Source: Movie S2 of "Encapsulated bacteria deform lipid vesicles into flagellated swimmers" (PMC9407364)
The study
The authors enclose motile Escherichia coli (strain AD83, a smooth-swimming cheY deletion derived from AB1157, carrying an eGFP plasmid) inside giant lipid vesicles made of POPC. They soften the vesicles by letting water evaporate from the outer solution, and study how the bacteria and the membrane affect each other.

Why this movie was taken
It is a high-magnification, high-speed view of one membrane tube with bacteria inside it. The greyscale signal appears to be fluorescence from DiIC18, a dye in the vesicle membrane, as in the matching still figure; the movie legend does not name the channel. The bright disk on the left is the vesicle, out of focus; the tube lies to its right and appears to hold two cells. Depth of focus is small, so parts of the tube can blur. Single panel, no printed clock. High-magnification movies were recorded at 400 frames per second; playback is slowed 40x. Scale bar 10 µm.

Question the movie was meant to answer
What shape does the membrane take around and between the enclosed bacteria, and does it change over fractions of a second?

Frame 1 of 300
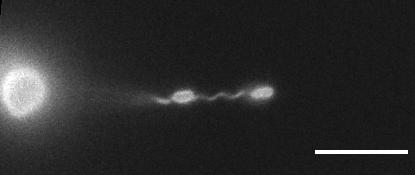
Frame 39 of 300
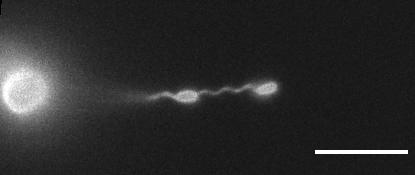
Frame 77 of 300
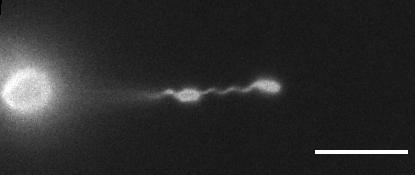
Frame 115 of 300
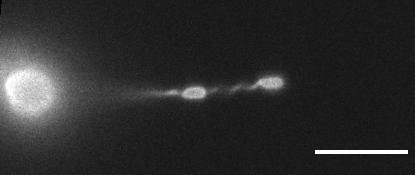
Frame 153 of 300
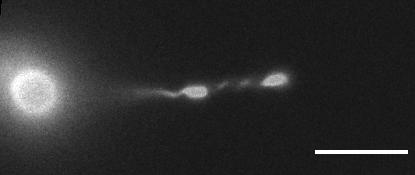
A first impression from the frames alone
The rear bundle slows while the tip bundle does not, and the rear body's slow swing stays near the difference. From the notes' frame-by-frame counts, the rear thread falls from about 75-76 Hz early to about 70 Hz from frame 191 on, while the tip thread stays at 81-85 Hz. A shared cause such as temperature or medium should slow both, so the rear cell probably meets more load or loses motor drive. The rear body's slow swing is 8-12 Hz, close to the tip-rear difference (about 8 Hz early, 12 Hz late). Two readings fit. The front bundle, pressing on the rear body, may beat against the rear cell's own rotation. Alternatively, the rear body's counter-rotation may speed up as its bundle slows, with the motor's rate relative to the body (the sum of the two) roughly constant. The tip cell shows no comparable slow swing, which either reading must explain.

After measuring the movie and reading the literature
Tubed tip bacterium spins backwards against its propeller
In one membrane tube, the front bacterium shows a second rotation at about 47 turns per second, opposite to its propeller and most likely its body turning backwards; the rear bacterium's slower rocking, near 10 per second, may be the same thing, but this is unproven, and the reported slowing of its propeller is small and uncertain.

What could not be tested comes first. No mark on a cell body was followed, so body roll is inferred from precession. The rear cell is a single case with about six slow cycles, and S4, the only other multi-cell movie at high magnification, is too coarsely sampled here.

A swimming E. coli turns its flagellar bundle one way and its body the other. The first reader saw that the rear cell swings slowly, that its bundle is slower than the tip's, and that it slows further. The reader offered a beat between bundles or counter-rotation of the rear body.

The two bundle rates differ: 82 Hz at the tip, 75 Hz at the rear. The slowing is weak, 75.2 to 72.8 Hz rather than to 70, with bootstrap p from 0.05 to 0.18. Random variation would be enough.

The slow swing is real, 2.9 degrees at 9.6 Hz. Its mean count is close to the beat's, 5.9 against 5.5 cycles, but the phases do not lock (p = 0.38). That test would find a strong beat in 80% of trials; a weak one remains possible.

The tip does have a second motion, at 47.5 Hz, nearly absent from the rear body. Depth read from focus, set against sideways position, gives the sense of rotation. In the tip cell the 47.5 Hz motion turns against the bundle in six of six comparisons (three regions, two depth signals), each band with p of 0.002 or less and steady through all four quarters. The lone cell of S3 shows the same pair, 89.8 and 48.6 Hz, more weakly: p = 0.05, two of three windows. A body line thus occurs in two of two end cells, and in S3 without any second cell.

For the rear cell the evidence is mixed. Its thread at 8.2-13 Hz turns against its bundle in all four quarters, but p is 0.056 and 0.077. The 6.8 Hz part shows no sense, and the body itself shows none in any band, its bundle included. S3 lacks a 10 Hz rotation, which neither supports nor excludes a beat in a two-cell tube. I put rear counter-rotation at 55%.

The source paper, in the text searched and in Figs. 3, 5 and S2, reports bundle rates and shape, not body roll. Counter-rotation with wobble is well known in free cells (PMC6126814). What is new is small: rate and sense for two end cells in a lipid tube. A slower roll for cells with tube on both sides is a suggestion from one cell.

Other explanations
1. Beat of the front bundle on the rear body (15%). For: close mean counts (5.5 and 5.9 cycles); some 82 Hz power in the rear thread in mid-movie; the lone S3 cell has no 7-13 Hz rotation (p = 0.91), as a beat requires. Against: no phase locking, p = 0.38, with 80% power for a strong beat only. Sense of rotation does not exclude a beat.

2. Slow tube bending or thermal motion of the rear body (30%). For: two peaks, few cycles, sense p 0.056-0.13, no sense at 5-8.2 Hz or in the body. Against: steady thread sense in 4 of 4 quarters at 8.2-13 Hz, and no such sense in the front thread.

3. Lasting slowdown of the rear motor by load or loss of drive (40% that it slowed lastingly; cause untested). For: -2.4 Hz. Against: p 0.05-0.18; the tip phase wanders too.

4. Constant motor rate, body speeding up as the bundle slows. Untestable: the slow rate scatters 6.8-11.2 Hz between 60-frame blocks, more than the 2.4 Hz to be matched.

5. Vibration or aliasing as the 47.5 Hz line (under 5%). For: S2 and S3 lines are close (47.5, 48.6 Hz). Against: absent from the rear body in the same frames, opposite steady sense.

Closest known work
Nearest: PMC6126814 (opened, passages). Salmonella bodies counter-rotate to the bundle and wobble because the bundle pushes the body off axis; body angular velocity is a population mean from image flicker. Same phenomenon. Left as new: per-cell rates and sense inside a lipid tube (2 end cells).
PMC11539103 (opened, passages): model with motor speed = filament rate minus signed body rate, and the bundle carried round with the body. Same relation; no tube data.
PMC13086583 (opened, passages): E. coli body-flagella counter-rotation as a torque dipole in a channel; solid walls.
PMC7214458 (opened, passages): E. coli in narrow tunnels, wobble and a drag model with body and bundle angular velocities; no membrane.
PMC7522084 (opened, passages): filament rates 98-115 Hz at 400 fps; no body roll in the passages read.
PMC9407364 (source, opened): bundle rates only.

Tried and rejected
Simple-threshold masks merged the thread into the rear body; opening was used instead. Single-frequency quadrature values reached 0.81 coherence at off-peak controls, so banded tests with surrogates replaced them. S3's body gave no clear quadrature (real-dominated, coherence 0.4-0.7); only its thread did. The rear body gave no sense in any band, including its bundle. S4 tilt spectra are broad and aliased. Negative bands behaved: front thread 7-13 Hz p = 0.17 and rear thread 42-53 Hz p = 0.37; S3 7-13 Hz p = 0.91 and 20-32 Hz p = 0.47.

